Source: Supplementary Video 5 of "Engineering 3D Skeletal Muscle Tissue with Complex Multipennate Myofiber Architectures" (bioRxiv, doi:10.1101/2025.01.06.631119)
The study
The authors 3D print cell-free collagen type I scaffolds laid out like different muscle architectures, cast mouse C2C12 myoblasts in a collagen/Matrigel gel around them, switch to differentiation medium, and test the structure and function of the resulting tissues.

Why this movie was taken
It is the calcium recording of one representative tissue with the convergent design, in which the scaffold's guidance cues are spread out at one end and tightly packed at the other. The tissue was cultured for about 14 days, loaded with the calcium dye Cal-520 AM (greyscale, brighter when intracellular calcium rises) and filmed whole at 37°C in Tyrode's solution on an epifluorescence stereomicroscope. Two parallel platinum electrodes delivered square pulses (90 V, 10 ms) at 1, 5, 10 and 20 Hz; the label at top left gives the frequency. Single panel. Acquisition was 100 frames per second; playback speed is not stated and no clock is printed. In the last frame the label and scale bar are dimmed too, probably an editing fade. Scale bar 1 mm.

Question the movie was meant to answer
What do calcium signal and tissue movement do at each stimulation frequency, and where in the tissue?

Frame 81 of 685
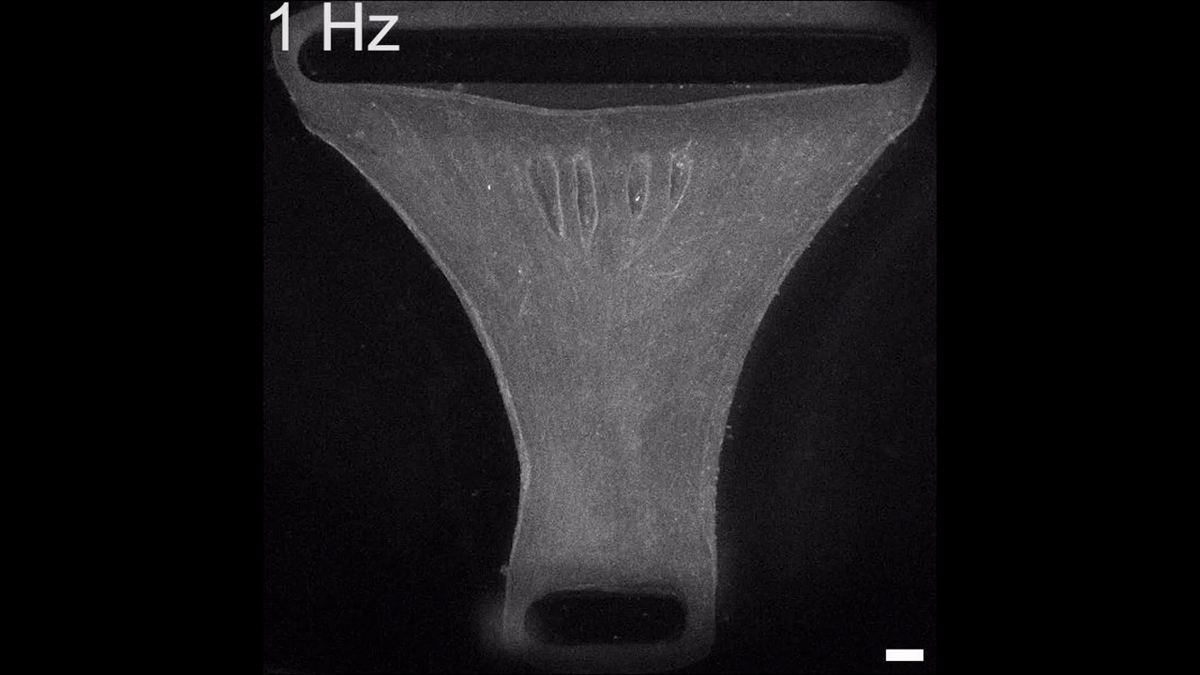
The tissue is an engineered muscle in which C2C12 myoblasts, cast around a printed collagen scaffold, have had about two weeks to fuse into myotubes. It is held at a wide and a narrow end, each looping around a dark slot where an anchor presumably sits. The smoothly concave free sides fit cells that have compacted the gel by pulling against those anchors. Faint streaks in the wide half lean toward the narrow end, as expected if cells follow the converging cues, though individual myotubes are not resolved. The lens-shaped, bright-rimmed gaps there are probably openings between scaffold struts that tissue did not fill.

In skeletal muscle, a field pulse depolarises the membrane, Cav1.1 voltage sensors open RyR1, and calcium leaves the sarcoplasmic reticulum to trigger cross-bridge cycling until SERCA pumps it back. Stepping from 1 to 20 Hz asks whether calcium clears between pulses or summates, and where the resulting force moves tissue.

At 1 Hz, Cal-520 is modest and fairly even, consistent with resting calcium between pulses, but one frame cannot establish this. The slightly brighter narrow half may simply hold more densely packed cells or thicker tissue, since single-wavelength dye intensity also follows cell mass and loading.

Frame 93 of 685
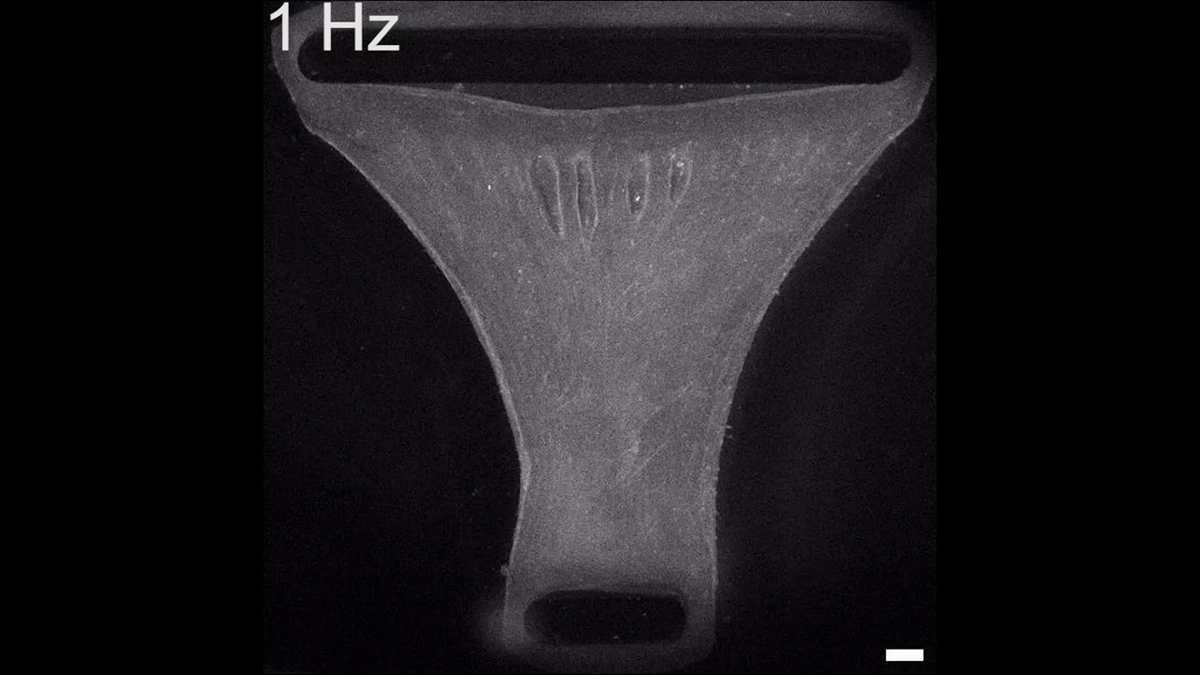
Small groups of myotubes are releasing calcium at separate times, while the tissue as a whole stays quiet. The streaks seen earlier just beyond the gaps have faded. A thin line of cells along the midline of the wide half then lit up and dimmed, and by now slanted streaks have appeared in the narrow half. Whole-tissue Cal-520 barely changes and the free edges hold still, so no twitch is visible.

Cells answering a field pulse should brighten almost together, so this scattered firing is probably spontaneous activity between pulses, as cultured myotubes often show. Each group likely calls on too few cross-bridges to move the tissue. Weak, patchy responses to a pulse remain possible, since no pulse marker is shown.

The earlier note treated the streaks only as alignment; some were transient calcium signals, likely single myotubes or chains of them. The slanted ones suggest that some cells in the narrow half lie off the long axis.

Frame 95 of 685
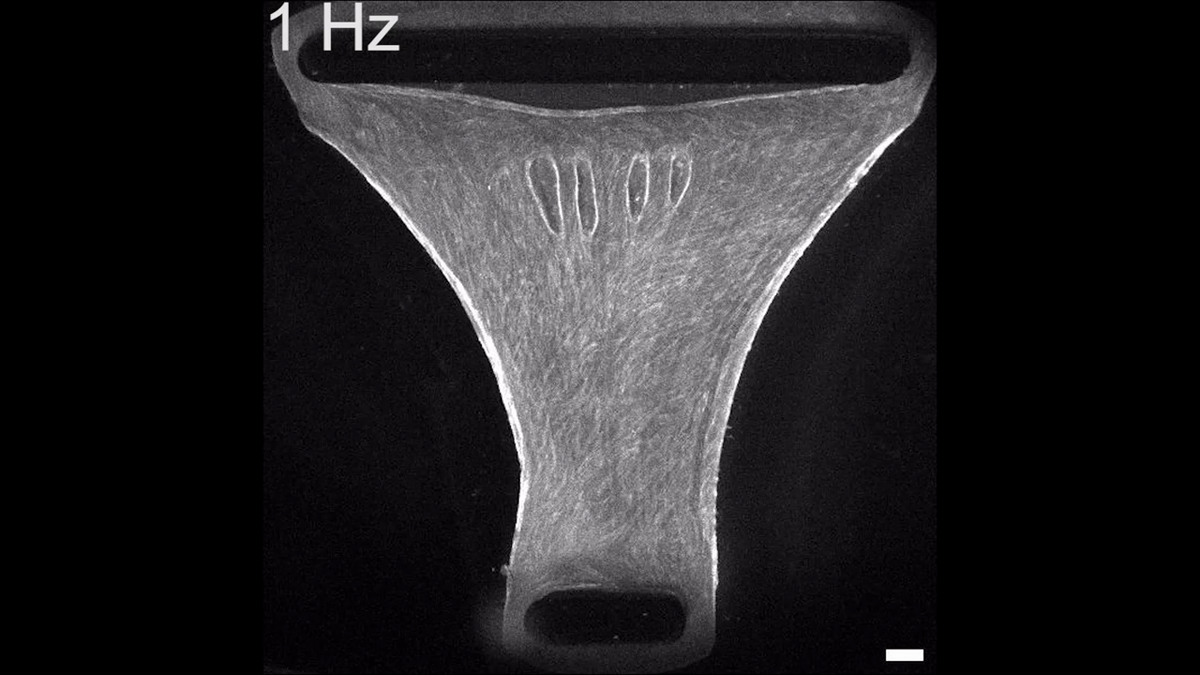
The electrical pulse has now very likely recruited myotubes throughout the tissue. Within two frames Cal-520 rises from the wide end to the narrow end, with no travelling front seen at this sampling. This fits direct depolarisation of many myotubes by the field, followed by RyR1 release, better than spread from cell to cell. The contrast with the earlier scattered firing supports calling that activity spontaneous and the even, dim state a resting baseline.

Active myotubes now reveal their own layout: they fan out at the wide end, but one side of the midline sweeps obliquely and the narrow half looks wavy and mixed, so convergence is imperfect. Free edges and gap rims are brightest, probably because cells pack densely there; the loops around the anchors brighten less.

The wide end's inner edge shifts slightly toward the narrow end, while the sides barely move. This may be the start of a twitch, since force normally lags calcium.

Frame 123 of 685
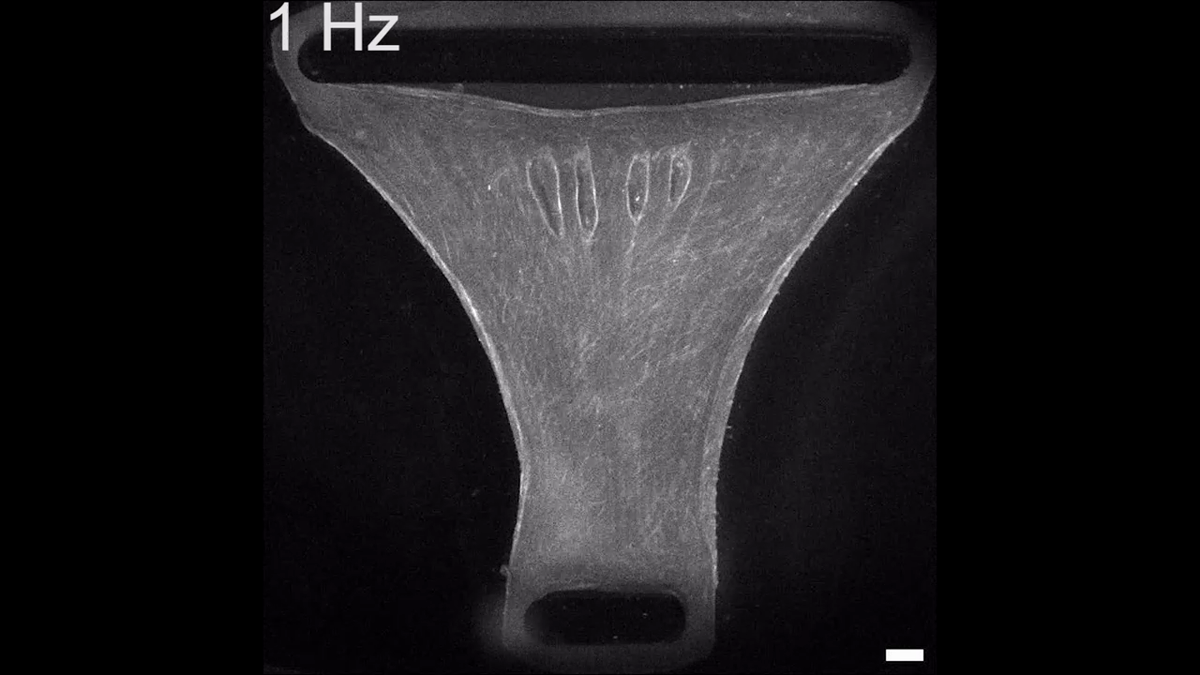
The myotubes clear most, but not all, of the pulse-evoked calcium before the next pulse. Cal-520 loses about half its rise in six frames and reaches its low point about 14 frames after the peak, with roughly a quarter of the rise still left throughout the tissue. SERCA re-uptake into the sarcoplasmic reticulum, helped by cytosolic buffering, is the likely cause of the fall, although dye unbinding also shapes it.

Calcium then partly rises again, about 16 to 22 frames after the peak. Both free edges, the oblique flank, one side of the narrow half and many single oblique myotubes brighten, the edges most, then ease without reaching the low point again. This is much more widespread than the firing before the pulse. It may be after-activity as the cells recover, although one cycle cannot show that the pulse timed it.

Faint stripes fanning across the wide end are probably the scaffold's struts or the rows between them, and many oblique myotubes cross them, which supports imperfect guidance. The wide end's inner edge and the narrow anchor's edge draw toward each other by roughly 10 µm and ease back as calcium falls, probably a tiny twitch held almost isometrically by the anchors.

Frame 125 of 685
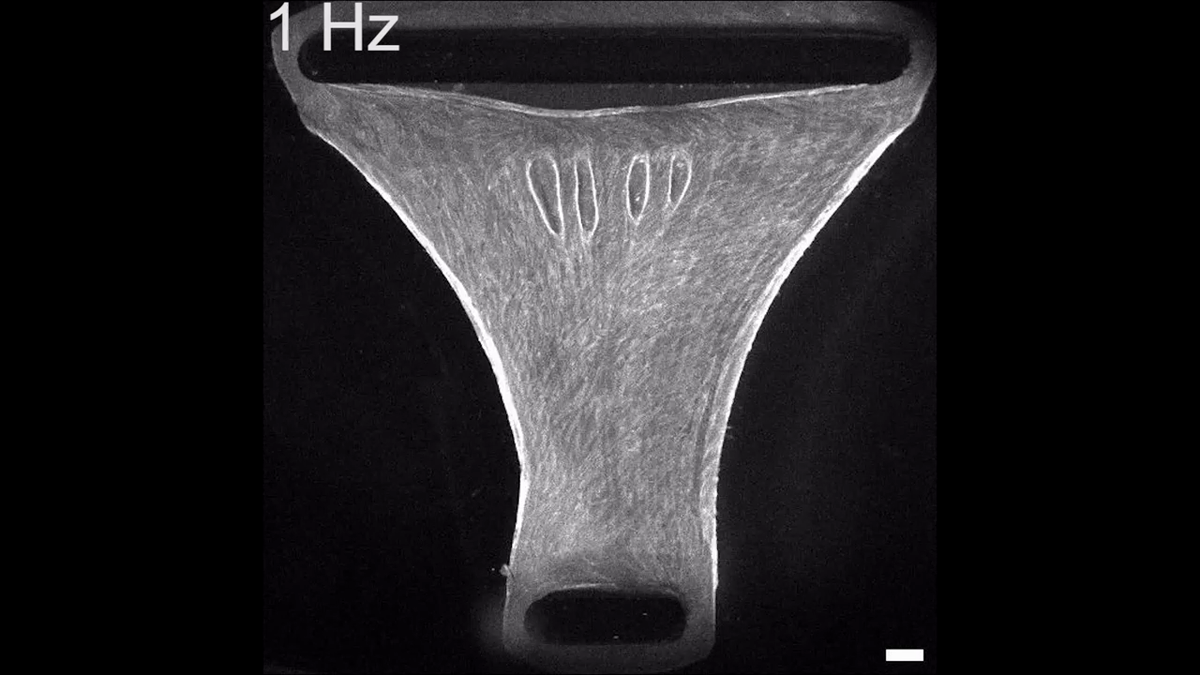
A second pulse has almost certainly fired the whole myotube population, about 30 frames after the first. If that spacing is the 1 s stimulus period, each frame is about 33 ms, so the earlier fall to its low point took roughly 0.45 s. Regular recurrence strengthens the case that the tissue-wide rise is pulse-evoked.

Cal-520 is already high throughout the tissue one frame after its pre-pulse level, with no front crossing it. Near-simultaneous membrane depolarisation and RyR1 release would explain this, while the slower fall fits SERCA pumping. This transient starts from a level about a third of the first rise above the pre-train rest and peaks slightly higher, so some residual calcium or ongoing firing underlies it, even at 1 Hz. The first true peak may have fallen between frames, however.

The brightest free edges and gap rims, dimmer anchor loops and oblique, mixed narrow-half streaks reappear, so these reflect lasting tissue organisation. The wide end's inner edge again shifts slightly toward the narrow end, consistent with a weak, mostly isometric twitch just beginning.

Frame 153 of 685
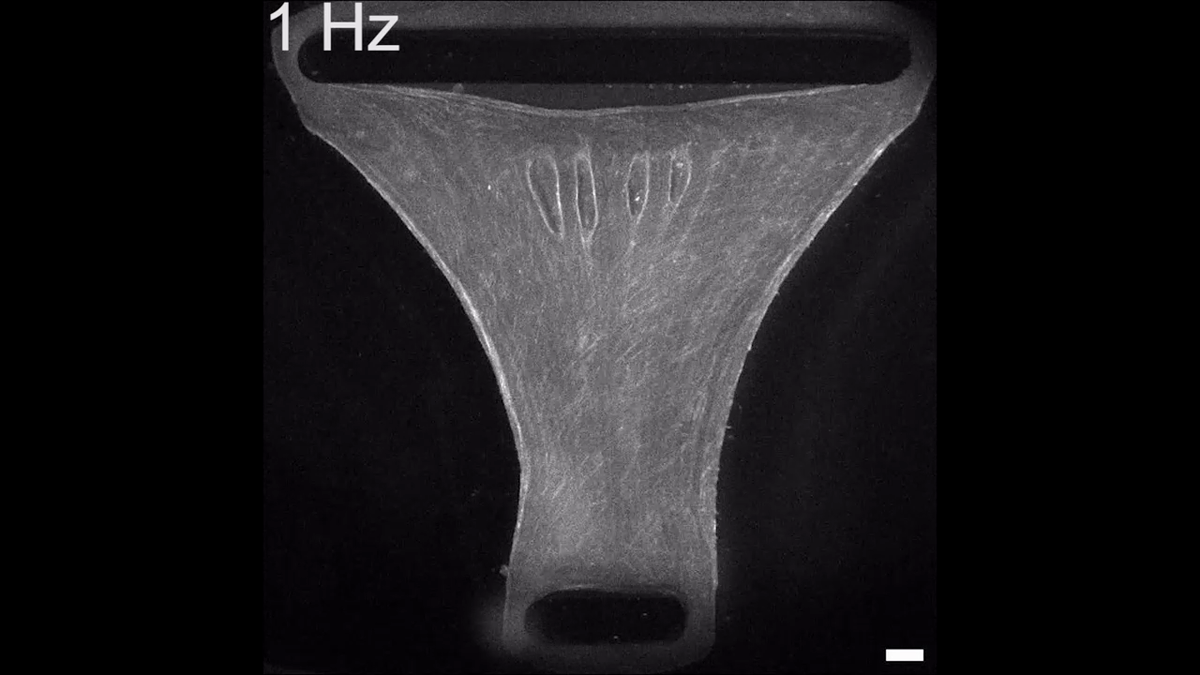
The myotubes again clear most of a pulse-evoked transient and then become partly active again, so the 1 Hz cycle repeats. Cal-520 falls to its low point about 14 frames after the peak, still above the level before the train. The free edges fall slightly later than the interior.

From about 16 frames after the peak, fine oblique streaks return and both edges brighten, with a smaller rise in much of the interior, cresting near 20 to 22 frames. The same delay and the same sites as after the first pulse suggest that the pulse times this after-activity, rather than it being independent spontaneous firing. The pulse probably silences the cells together while membranes recover, after which the border cells and oblique flank become excitable again in step. Edge myotubes, probably aligned by tension along the free border, take part most strongly.

By now, oblique myotubes beside the midline below the gaps are active, as before the second pulse, hinting at a more excitable or more mature group. The border beside the oblique flank moves outward by about 30 µm while calcium is high and eases back as it falls, with the wide end's inner edge moving less. The twitch is therefore real but tiny, although edge brightening exaggerates it somewhat.

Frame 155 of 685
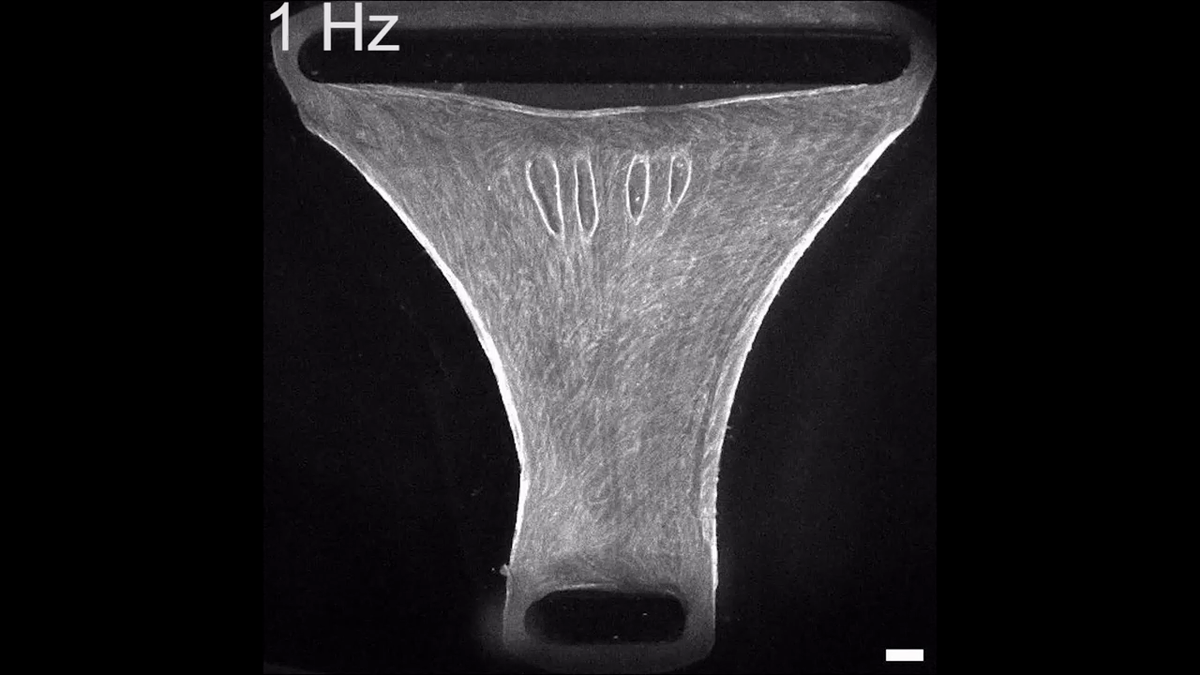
A third pulse has almost certainly fired the whole myotube population, again about 30 frames after the last, so the tissue appears to follow 1 Hz stimulation one-for-one. Cal-520 rises in the wide fan, narrow half and free edges within two frames, with no visible front, again favouring direct field excitation over cell-to-cell spread. The oblique cluster beside the midline, active just before, no longer stands out from its neighbours. Its spontaneous firing evidently did not keep the surrounding tissue from answering, though whether those same cells fired again cannot be resolved.

Recruitment also exposes structure in the narrow half: a bright edge bundle is set off from the interior by a darker seam and contains slanted segments, while some interior streaks curl. Myotubes there are probably guided by border tension as well as scaffold cues, with some poorly aligned.

The outline barely moves, so any early shortening remains slight against the anchors.

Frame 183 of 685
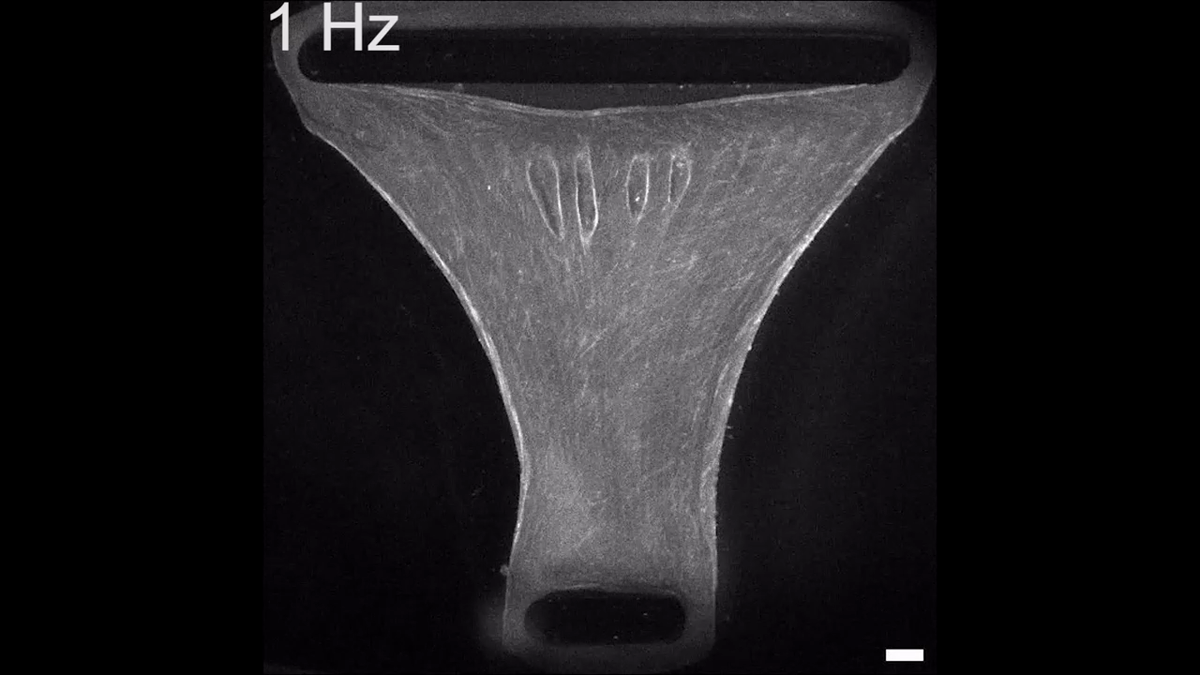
The myotubes clear the third pulse's calcium and again pass from a shared quiet spell to renewed activity. Cal-520 loses most of its rise within about six frames and is lowest near 14. Oblique streaks reappear soon after, roughly 0.5 s after the peak if pulses are 1 s apart. A steep early fall, then a slower tail, fits SERCA uptake and buffering.

Around two-thirds of the way through the interval, the edges and the oblique flank brighten together and then partly fade, with a smaller rise across the interior. This is weaker than the evoked response, but it has now followed all three pulses at a similar delay and in the same places. The pulse therefore probably leaves neighbouring cells recovering in step, so they briefly become excitable together; mechanical or electrical coupling is also possible. Much of the activity between pulses is thus timed by stimulation, with scattered firing on top.

By now, separate oblique myotubes remain active below the gaps, again suggesting a persistently excitable region. The slight pulse-timed shift at the wide end and oblique flank recurs, but the grouped activity adds no clear movement of its own.

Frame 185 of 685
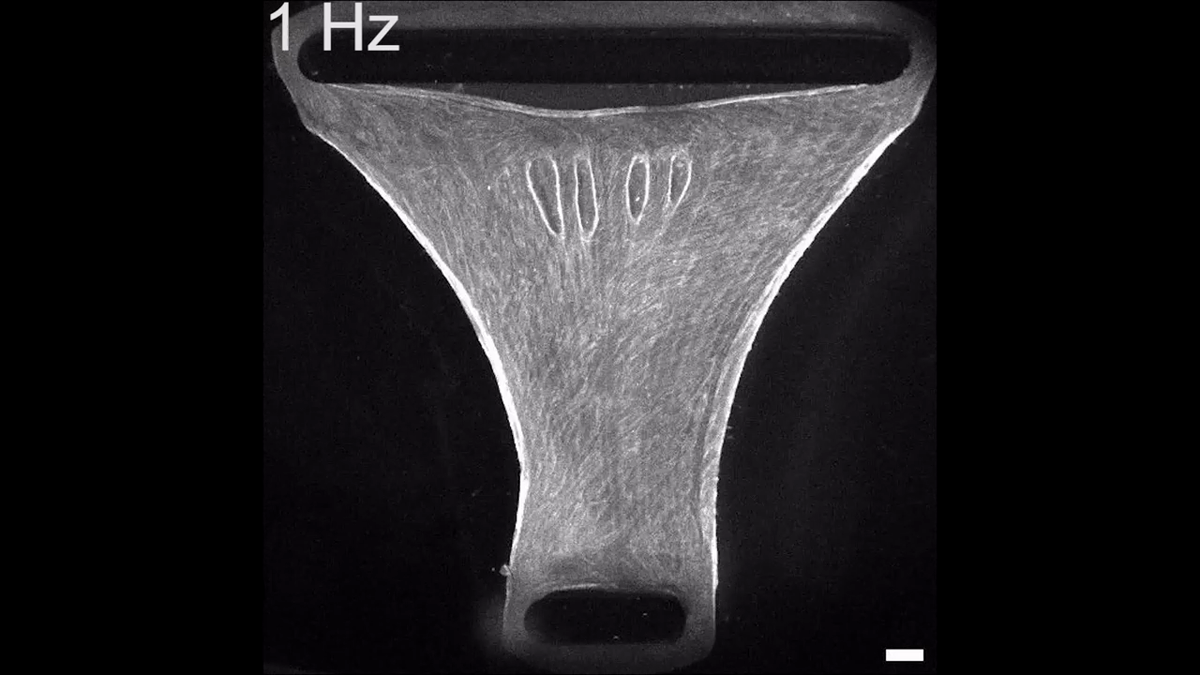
A fourth pulse has almost certainly fired the whole myotube population, 30 frames after the third, so the muscle continues to answer 1 Hz one-for-one. Cal-520 is high throughout the tissue within one frame of its pre-pulse level, about 33 ms if the pulses are 1 s apart, and holds there into the next. The peak closely matches the last two, with no obvious fatigue or further build-up. One second is therefore probably enough for RyR1 to recover and SERCA to refill the stores, though the free edges are near saturation and could hide small differences.

The flank that brightened in the after-activity of the last interval responds along with its neighbours. That weaker release evidently left its cells neither refractory nor badly depleted, although individual myotubes cannot be tracked.

The side edges and gap rims barely move at this early stage, as expected if force lags calcium, so shortening remains slight despite release throughout the tissue.

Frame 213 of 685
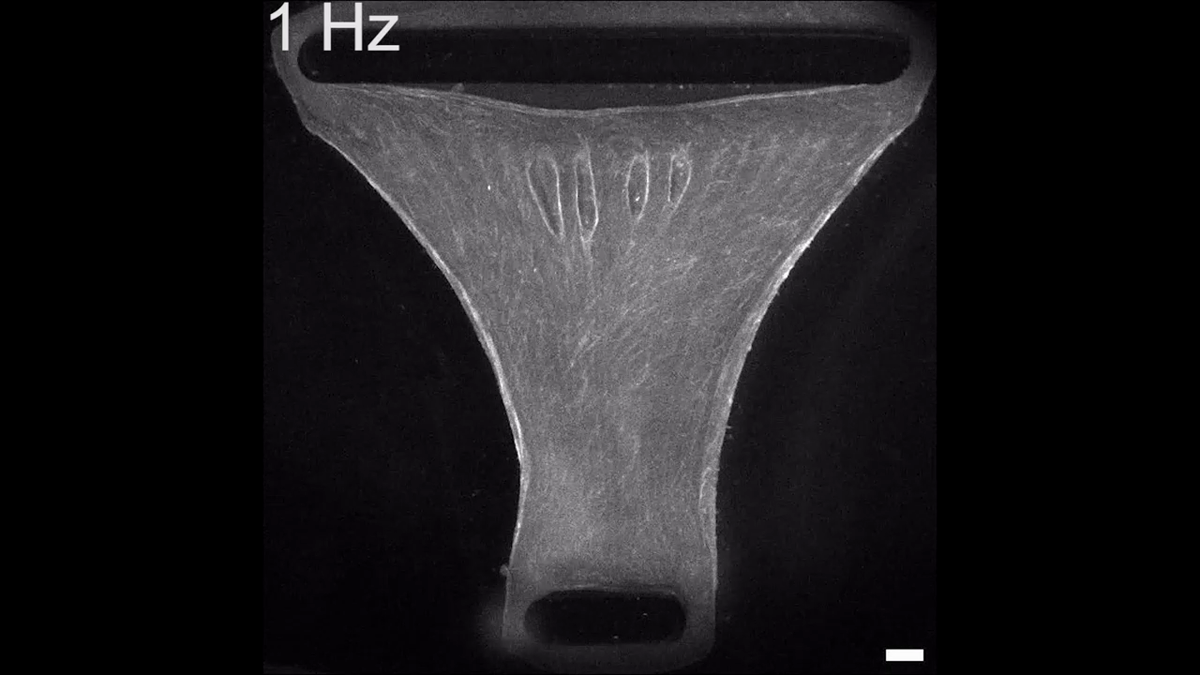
The myotubes clear most of the fourth pulse's calcium and become partly active again, on the same schedule as before. Cal-520 has dropped well below its peak by six frames, is lowest at about 12 to 14, and fine oblique streaks return soon after, so SERCA clearance shows no obvious slowing over these pulses. The low point again stays above the level before the train without climbing from pulse to pulse.

Around two-thirds of the way through the interval, the side edges and the oblique flank brighten modestly together, then partly fade. They have now done so after every pulse, at nearly the same delay, which makes chance grouping unlikely. The pulse probably resets these cells, which then recover excitability at similar times, so firing between pulses depends on stimulation. Coupling between neighbours could still contribute, as could the slight stretch when the twitch relaxes.

By now a few distinct oblique myotubes, including one near the midline below the gaps, remain active, again marking that region as excitable. This patchy release adds no movement distinguishable from the small pulse-timed twitch.

